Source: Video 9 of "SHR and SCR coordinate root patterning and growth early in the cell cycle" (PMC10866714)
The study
The authors use long-term 3D light sheet and confocal imaging of living Arabidopsis roots to follow the transcription factors SHR and SCR in single nuclei, and ask how they relate to whether a cell divides formatively (daughters with different fates) or proliferatively (daughters with similar fates).

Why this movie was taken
The authors use nuclear size as a stand-in for position in the cell cycle, and this time course was used to relate the two. It shows one growing root of the PlaCCI cell cycle marker line; no treatment is stated. Blue is CDT1a-CFP (G1 marker); red is H3.1-mCHERRY, a histone label in nuclei; green is CYCB1;1-GFP, a mitotic cyclin (generally marks late G2 to mitosis; may look yellow where it overlaps red). Single panel: maximum projection of a light sheet stack, registered (aligned over time). Printed clock 00:00:00 to 09:30:00 over 20 frames, so about 30 min per frame if evenly spaced. Scale bar 50 µm.

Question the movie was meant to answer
How does the size of a nucleus relate to the cell cycle stage reported by the markers?

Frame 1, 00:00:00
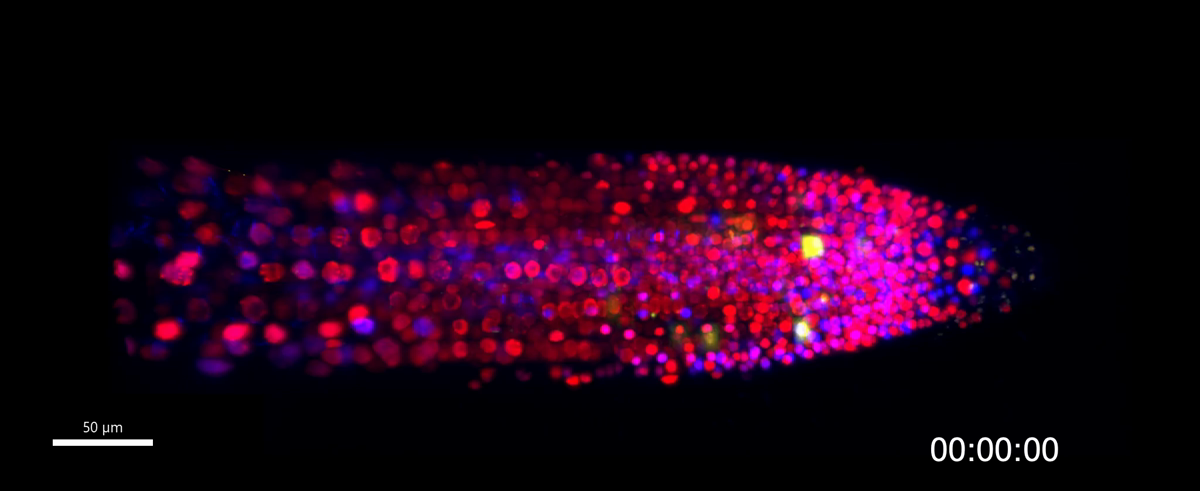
This is a living Arabidopsis root tip, where meristem cells divide in long files behind the protective root cap and their older descendants, farther shootward, stop dividing and elongate. PlaCCI reads each cell's cycle stage. CDT1a helps license replication origins, building up in G1 and being destroyed as S phase starts. Histone H3.1 is loaded into chromatin during replication, and CYCB1;1 accumulates from late G2 until its destruction in mitosis. A nucleus should enlarge as it passes from G1 to G2, and the movie tests whether size can stand in for stage.

The meristem is cycling asynchronously: small nuclei are densely packed near the tip, many with both CDT1a and H3.1 signal, although projection may superimpose nuclei from different layers. Only two cells there carry strong CYCB1;1, with roughly ten fainter ones, a small minority of the meristem, as expected if late G2 and mitosis are brief.

Shootward, nuclei are larger and more widely spaced, consistent with cells leaving the meristem. In the close-up, some are H3.1-rich, others keep CDT1a, and none clearly shows CYCB1;1. Such cells often replicate DNA without dividing (endoreduplication) in Arabidopsis roots, so here size probably also reflects ploidy and cell type, and would report cycle stage best within the meristem. A single time point cannot establish this.

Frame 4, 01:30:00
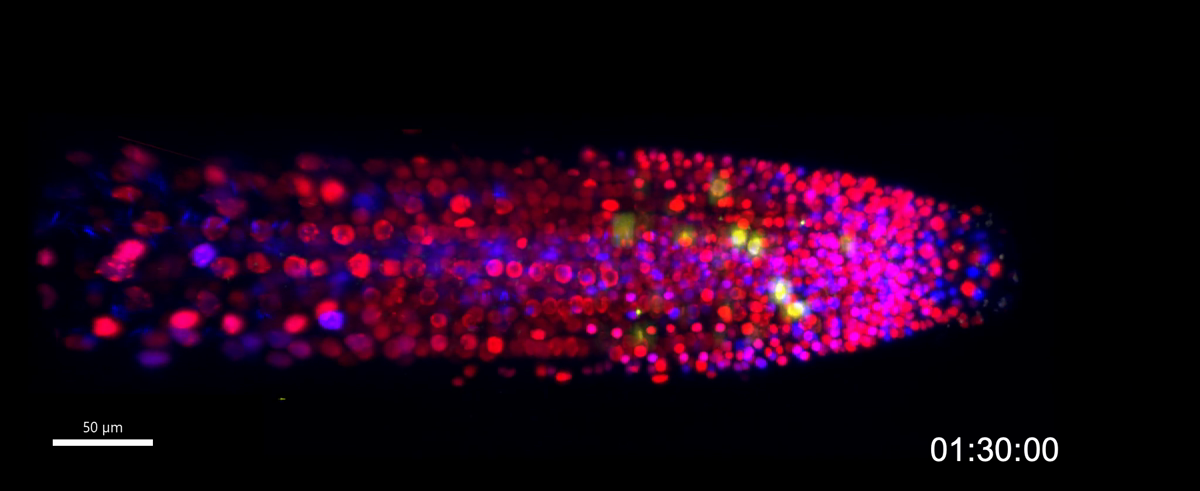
The meristem turns over its CYCB1;1-positive cells and their number rises to about fifteen, so more cells are passing through late G2 and mitosis. The two strong starters fade over an hour rather than at once: by 00:30 the brightest is about a third dimmer and the other has changed from a compact core to an even, cell-wide fill, perhaps after nuclear envelope breakdown. By 01:00 both are dark. At 01:00 one flank cell carries a short oblique cyclin bar within a diffuse block, and by 01:30 it is dark, fitting a metaphase plate followed by destruction at anaphase, though chromosomes and daughters are not resolved. Two adjacent pairs have brightened, probably neighbours approaching mitosis rather than sisters.

Shootward, two older nuclei change phase in opposite directions. One gains CDT1a without H3.1 or CYCB1;1, a G1-like state perhaps between endocycles, while its apparent width rises from about 8.5 to 10 µm, part of which may be brightness. Another, in the same central row, loses three quarters of its CDT1a between 01:00 and 01:30 yet keeps speckled H3.1 and its roughly 10 µm width. That fits S-phase entry without mitosis.

These nuclei draw away from the meristem, the distance growing by roughly a tenth, so their cells are elongating.

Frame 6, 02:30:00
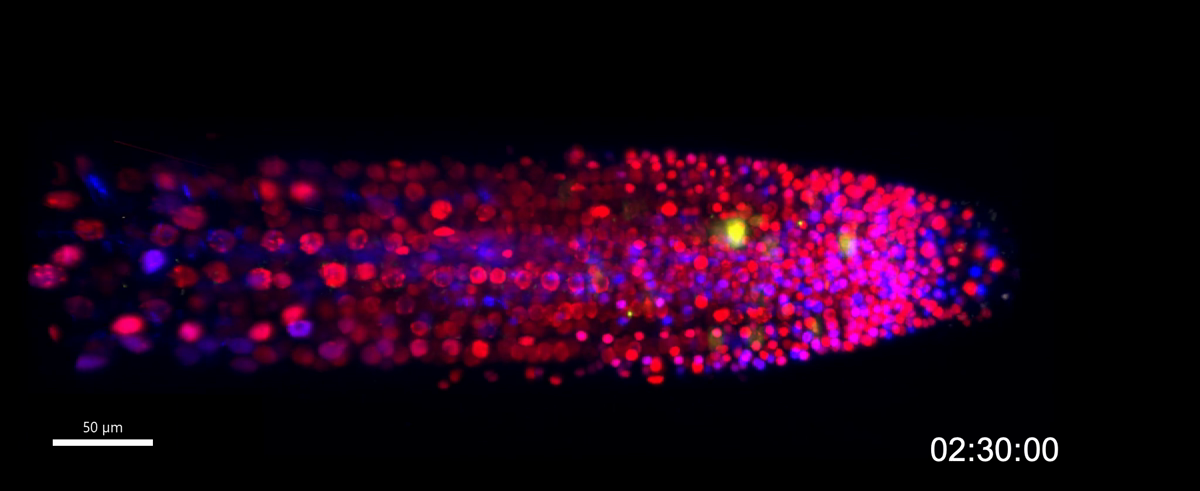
The bright meristem cells pass through mitosis individually. In each of the two CYCB1;1-positive pairs, one partner loses its signal while the other stays bright: in one pair the more shootward cell is dark by 02:00 and its neighbour by 02:30, and in the other pair the tipward cell fades first. This staggering supports separate neighbours over new sisters and fits each cell destroying its cyclin on its own timetable, probably at anaphase. The last cell of the four has held its cyclin for at least an hour, and a separate cell nearer the tip is also still bright. The cell-sized block farther shootward lost most of its cyclin within 30 min: slow build-up, abrupt destruction. At 01:30 and 02:00, further cells on one flank show narrow cyclin bars in dim blocks, so metaphase-like shapes recur in cells that never become very bright. By 02:30 the wave is ebbing, with about ten positive cells instead of fifteen.

Shootward, the CDT1a-rich nucleus keeps its signal with no evident H3.1 gain or enlargement, consistent with a prolonged G1-like state. Two overlapping nuclei nearby separate, but their different H3.1 textures were already distinct at 01:30, so this is relative movement, not division. The spacing between older and younger nuclei grows by about another tenth, so elongation continues.

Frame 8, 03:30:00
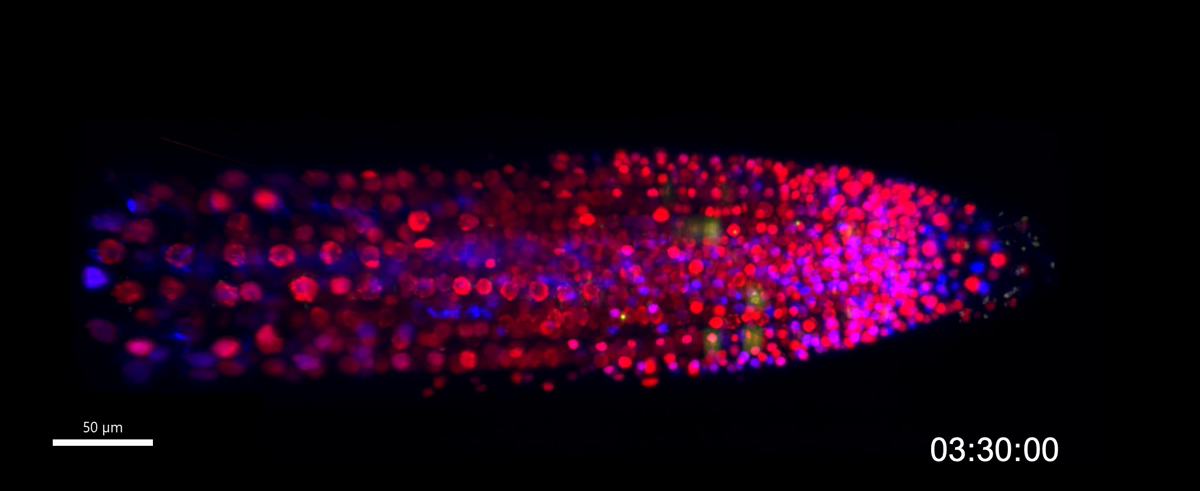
A burst of mitoses ends: both bright meristem cells lose their CYCB1;1 within 30 min, consistent with destruction at anaphase, though no daughter pair can be resolved, and only five to seven clear positive cells remain. Other cells are moving up behind them. Two cells in an outer file, already dimly positive at 02:30, keep building CYCB1;1 through 03:30, and dim patches grow in inner files. The signal fills cell-shaped blocks in which H3.1-labelled nuclei still stand out, suggesting mostly cytoplasmic cyclin in G2. The lost signal was brighter and more compact, probably closer to mitosis. Projection prevents a fair comparison of their nuclear sizes.

Shootward, an older nucleus that had been strongly CDT1a-positive since the start loses almost all of it between 02:30 and 03:00. Its H3.1 stays about as bright and its width stays about 10 µm, and no CYCB1;1 appears, which fits abrupt CDT1a destruction on entering S phase, probably of an endocycle. A second CDT1a-rich nucleus, closer to the cut-off of the view, stays positive without clear enlargement, so older neighbours are also out of step.

Displacement increases with distance from the tip: about 25 µm in the hour for that nucleus but only a few micrometres in the meristem. Elongation is therefore graded, carrying the oldest cells out of view.

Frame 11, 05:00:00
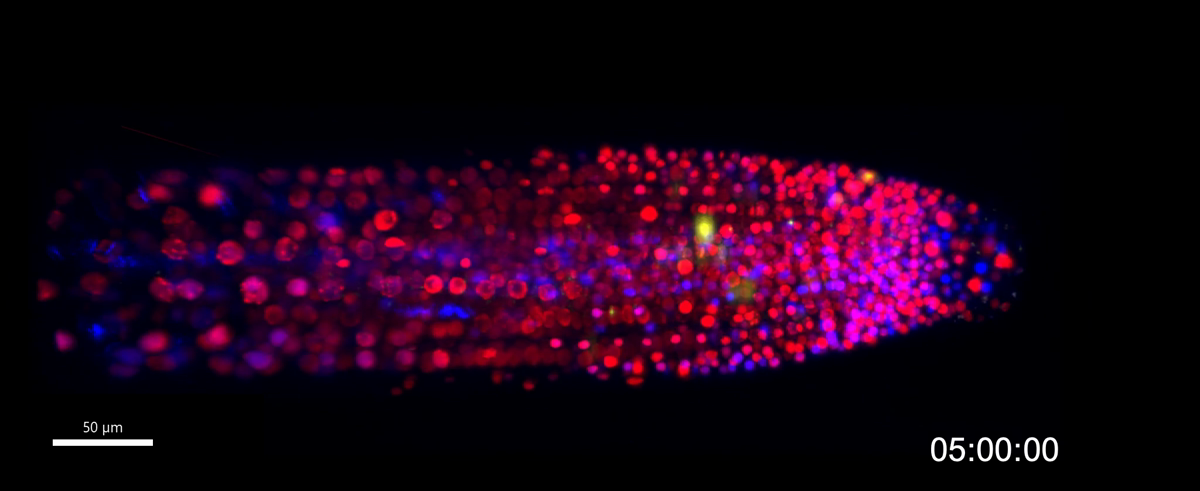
Meristem cells still pass through late G2 and mitosis mostly one by one, but one file now acts together. Four short, adjacent inner cells, about 9 µm apart along the root axis, build up CYCB1;1 side by side from about 04:30 and brighten by 05:00, probably neighbours that share a recent division history. In another inner file, a dim block about two cells long loses its shootward half by 04:00. The tipward cell keeps its cyclin, brightens through 04:30 and by 05:00 has a compact core about the size of a nucleus. That fits cytoplasmic cyclin concentrating in or around the nucleus as mitosis nears, though division itself is not seen.

The two dim outer-file cells go dark together by 04:00 without a bright state being seen. A short bright phase could fall between frames, so dimness alone does not place a cell far from mitosis, as I implied earlier. Also at 04:00 a dim cell nearer the tip on that flank shows a narrow cyclin bar across the root axis and is dark by 04:30, fitting metaphase then anaphase.

Elongation stays graded, older nuclei drawing about 20 µm farther from the meristem. The CDT1a-rich nucleus is still positive at 04:30, then leaves view, its next phase unseen.

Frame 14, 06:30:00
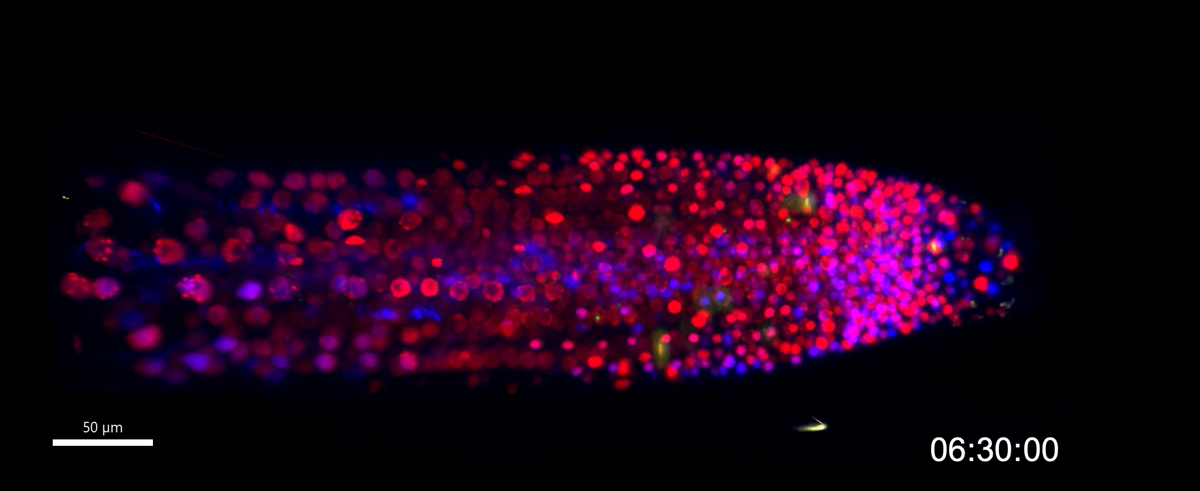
The row of four cyclin-positive neighbours goes dark almost together: three lose CYCB1;1 by 05:30 and the most shootward by 06:00, as if they divide within an hour of each other. Elsewhere cells keep their own timetables. The inner-file patch that was dim at 05:00 brightens by 05:30, concentrates into a nucleus-sized core in one cell by 06:00, and is gone by 06:30, strengthening the link between compaction and approaching mitosis. The previous bright cell loses its signal within the first 30 min. In an outer file, one cell loses its cyclin between 06:00 and 06:30, just as a tipward cell in about the same file brightens. On the opposite flank, one cell brightens with a compact core by 06:00 and is dark by 06:30, when a cell tipward of it forms a narrow bar across the root axis, as flank cells did earlier. It may be a metaphase plate carrying cyclin, but chromosomes are not resolved.

Shootward, another older nucleus shifts over 90 min from mixed H3.1 and CDT1a to mostly CDT1a, with no visible CYCB1;1. Its width changes too little to separate from blur, so this second case supports a G1-like state between endocycles with at most a small size change. Its neighbour becomes two-lobed, probably overlapping nuclei sliding apart as elongation continues.

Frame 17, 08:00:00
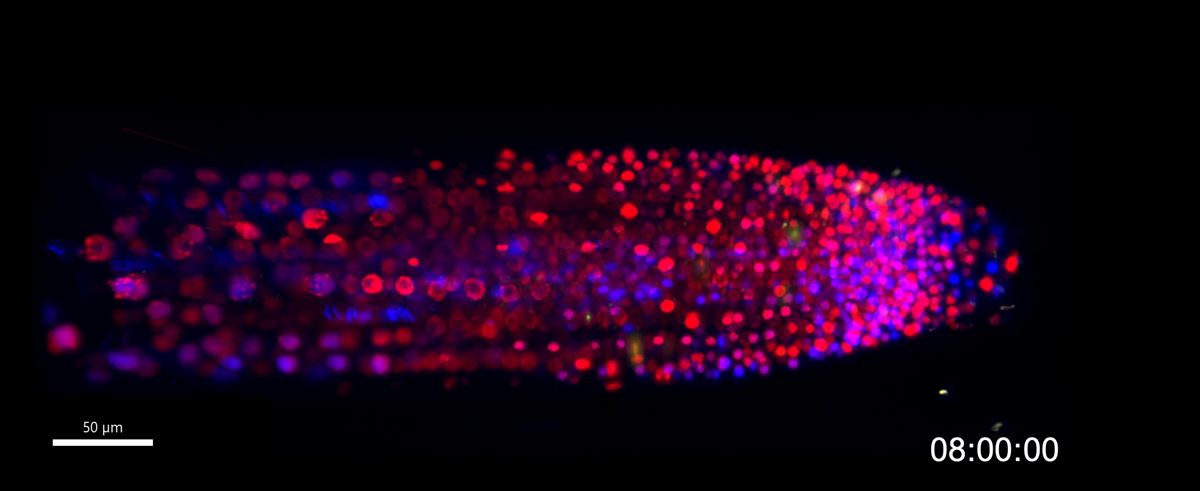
Two older, shootward nuclei leave their G1-like state in the same half hour. The second CDT1a-rich nucleus, in the central row, stays bright to 07:30, but by 08:00 its place in the file holds a nucleus of similar or slightly larger outline with only dim, patchy H3.1. A CDT1a-positive nucleus nearer the flank dims by 07:30 and is almost free of CDT1a by 08:00, its H3.1 little changed. Abrupt CDT1a destruction on entering S phase fits, as in the older nuclei that switched earlier. With no CYCB1;1 visible, these are probably endocycles. The marker state switches without a jump in size, though overlapping nuclei make the central outline uncertain.

The flank cell with the cyclin bar is dark by 07:00, supporting metaphase followed by anaphase destruction, although daughters are unresolved. Inner cells take turns: one forms a compact CYCB1;1 core by 07:00 and loses it by 07:30, as a neighbour brightens and goes dark by 08:00. New positive cells then appear on both flanks; one of them, dim at 07:30, holds a narrow bar by 08:00, so the same shape recurs.

Elongation continues: older nuclei move about 30 µm shootward, meristem nuclei only a few.

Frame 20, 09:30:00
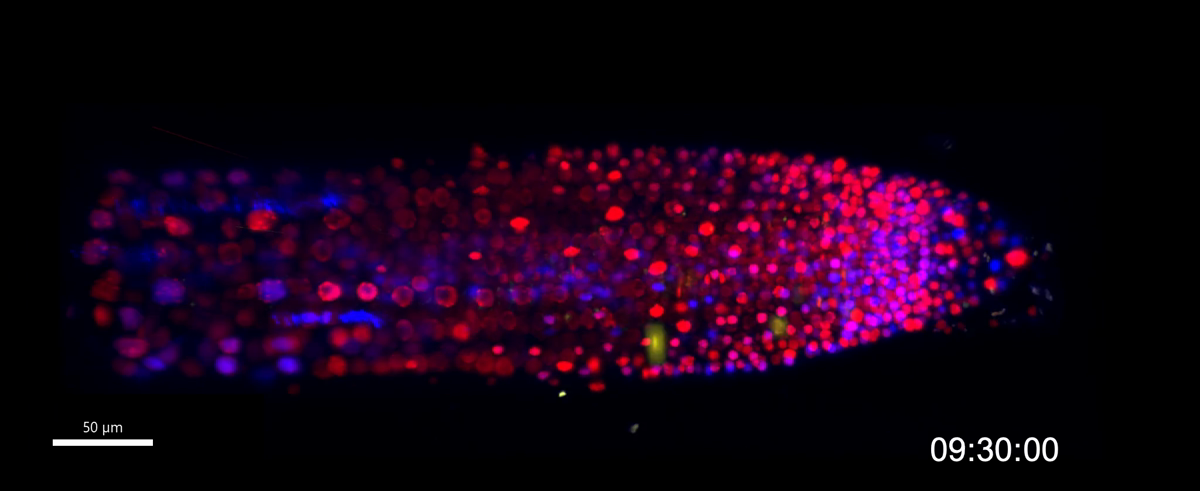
The outermost file on one flank shows neighbouring cells moving through G1 separately. The nucleus nearest the tip in a CDT1a-positive row holds both CDT1a and H3.1 at 08:30, loses about half its CDT1a by 09:00 and nearly all by 09:30, while its H3.1 stays almost constant. Its shootward neighbour instead gains about a quarter more CDT1a as its H3.1 dims. The first fits S-phase entry, with CDT1a destroyed and older H3.1 retained; the second fits continued G1. Neither visibly enlarges, so marker state again changes before any obvious change in size, although blur limits measurement.

In the meristem, the narrow CYCB1;1-positive flank cell goes dark by 08:30, when fewer cells carry clear cyclin than at almost any earlier time. A separate cell tipward of it builds up cyclin from then and fills a bright, cell-shaped block by 09:30, consistent with late G2, while a second inner cell brightens nearer the tip. Their outcomes are unseen.

Elongation carries older nuclei about 20 to 35 µm shootward, more for those farther from the tip. The striated CDT1a-channel signal that brightens beside them is not nuclear, so is probably autofluorescence rather than G1.

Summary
The root tip sustains growth by dividing cells in its meristem and passing their descendants shootward to elongate. Throughout the 9.5 h, meristem cells cycled mostly out of step. CYCB1;1-positive cells rose to about fifteen between 00:30 and 02:00, then fell to roughly three to ten. Late cells could still become bright. The cause of the fall is unknown: a chance wave of mitoses or slower cycling under imaging could explain it. Cells built up cyclin over about 0.5–2 h, then lost it, usually within 30 min, consistent with destruction in mitosis. One row of four neighbours rose together by 05:00 and was dark by 06:00. Narrow cyclin bars suggesting metaphase appeared repeatedly (for example 01:00, 04:00, 06:30 and 08:00), but no daughter pair was resolved.

Older nuclei were larger, more widely spaced and never clearly CYCB1;1-positive. Several were CDT1a-rich for hours, and four lost it abruptly, by 01:30, 03:00 and (two) 08:00, probably entering S phase of an endocycle. Displacement was greatest farthest from the tip, so elongation was graded and continuous.

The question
The movie answers this only partly. The markers separate cycle stages: CDT1a-rich and H3.1-rich nuclei coexist in every frame, and CYCB1;1 marks brief late stages. Other work with PlaCCI also takes CDT1a loss as S-phase entry (PMC10760015). No single nucleus was followed from G1 to mitosis, because crowding, projection and 30-min sampling hide outlines and daughters. The clearest size difference, small meristem against large shootward nuclei (00:00 to 09:30), follows developmental position and probably ploidy. When older nuclei lost CDT1a they did not jump in size; two stayed near 10 µm wide across the switch (01:00–01:30, 02:30–03:00). One widened modestly while gaining CDT1a (about 8.5 to 10 µm, 00:00–01:30), though brightness may contribute. Size therefore cannot be read as stage across the whole root. Within one meristem cell type it may still work, which needs 3D volume tracking.

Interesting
First, older nuclei end a long CDT1a-positive phase abruptly and separately. One was positive for at least 4.5 h (00:00–04:30) before leaving view, while another lost CDT1a between 02:30 and 03:00. These may be gaps of different length between endocycles, or in some cells a final G1-like exit. Confidence is high for the losses, moderate for S-phase entry. Tracking each nucleus with EdU pulses and DNA-content measurement would distinguish them.

Second, CYCB1;1 often changed from a diffuse block to a compact core or bar before disappearing (03:30–05:30 and 05:00–06:30). Cyclin may concentrate in or around the nucleus, then at the metaphase plate. Confidence is moderate, as dim cells also went dark with no bright phase seen and one core first spread evenly (00:00–00:30). Imaging every 2–3 min with a nuclear-envelope or microtubule marker would test it.

Third, H3.1 was speckled in many older nuclei but even in many meristem nuclei. H3.1 may be kept at chromocentres while lost elsewhere. H3.1 eviction with H3.3 replacement is reported in the last cell cycle of cells leaving the root meristem (PMC7600056). Confidence in the texture is fairly high, in replacement here low. Co-imaging H3.3 and a centromere or heterochromatin marker would test it.

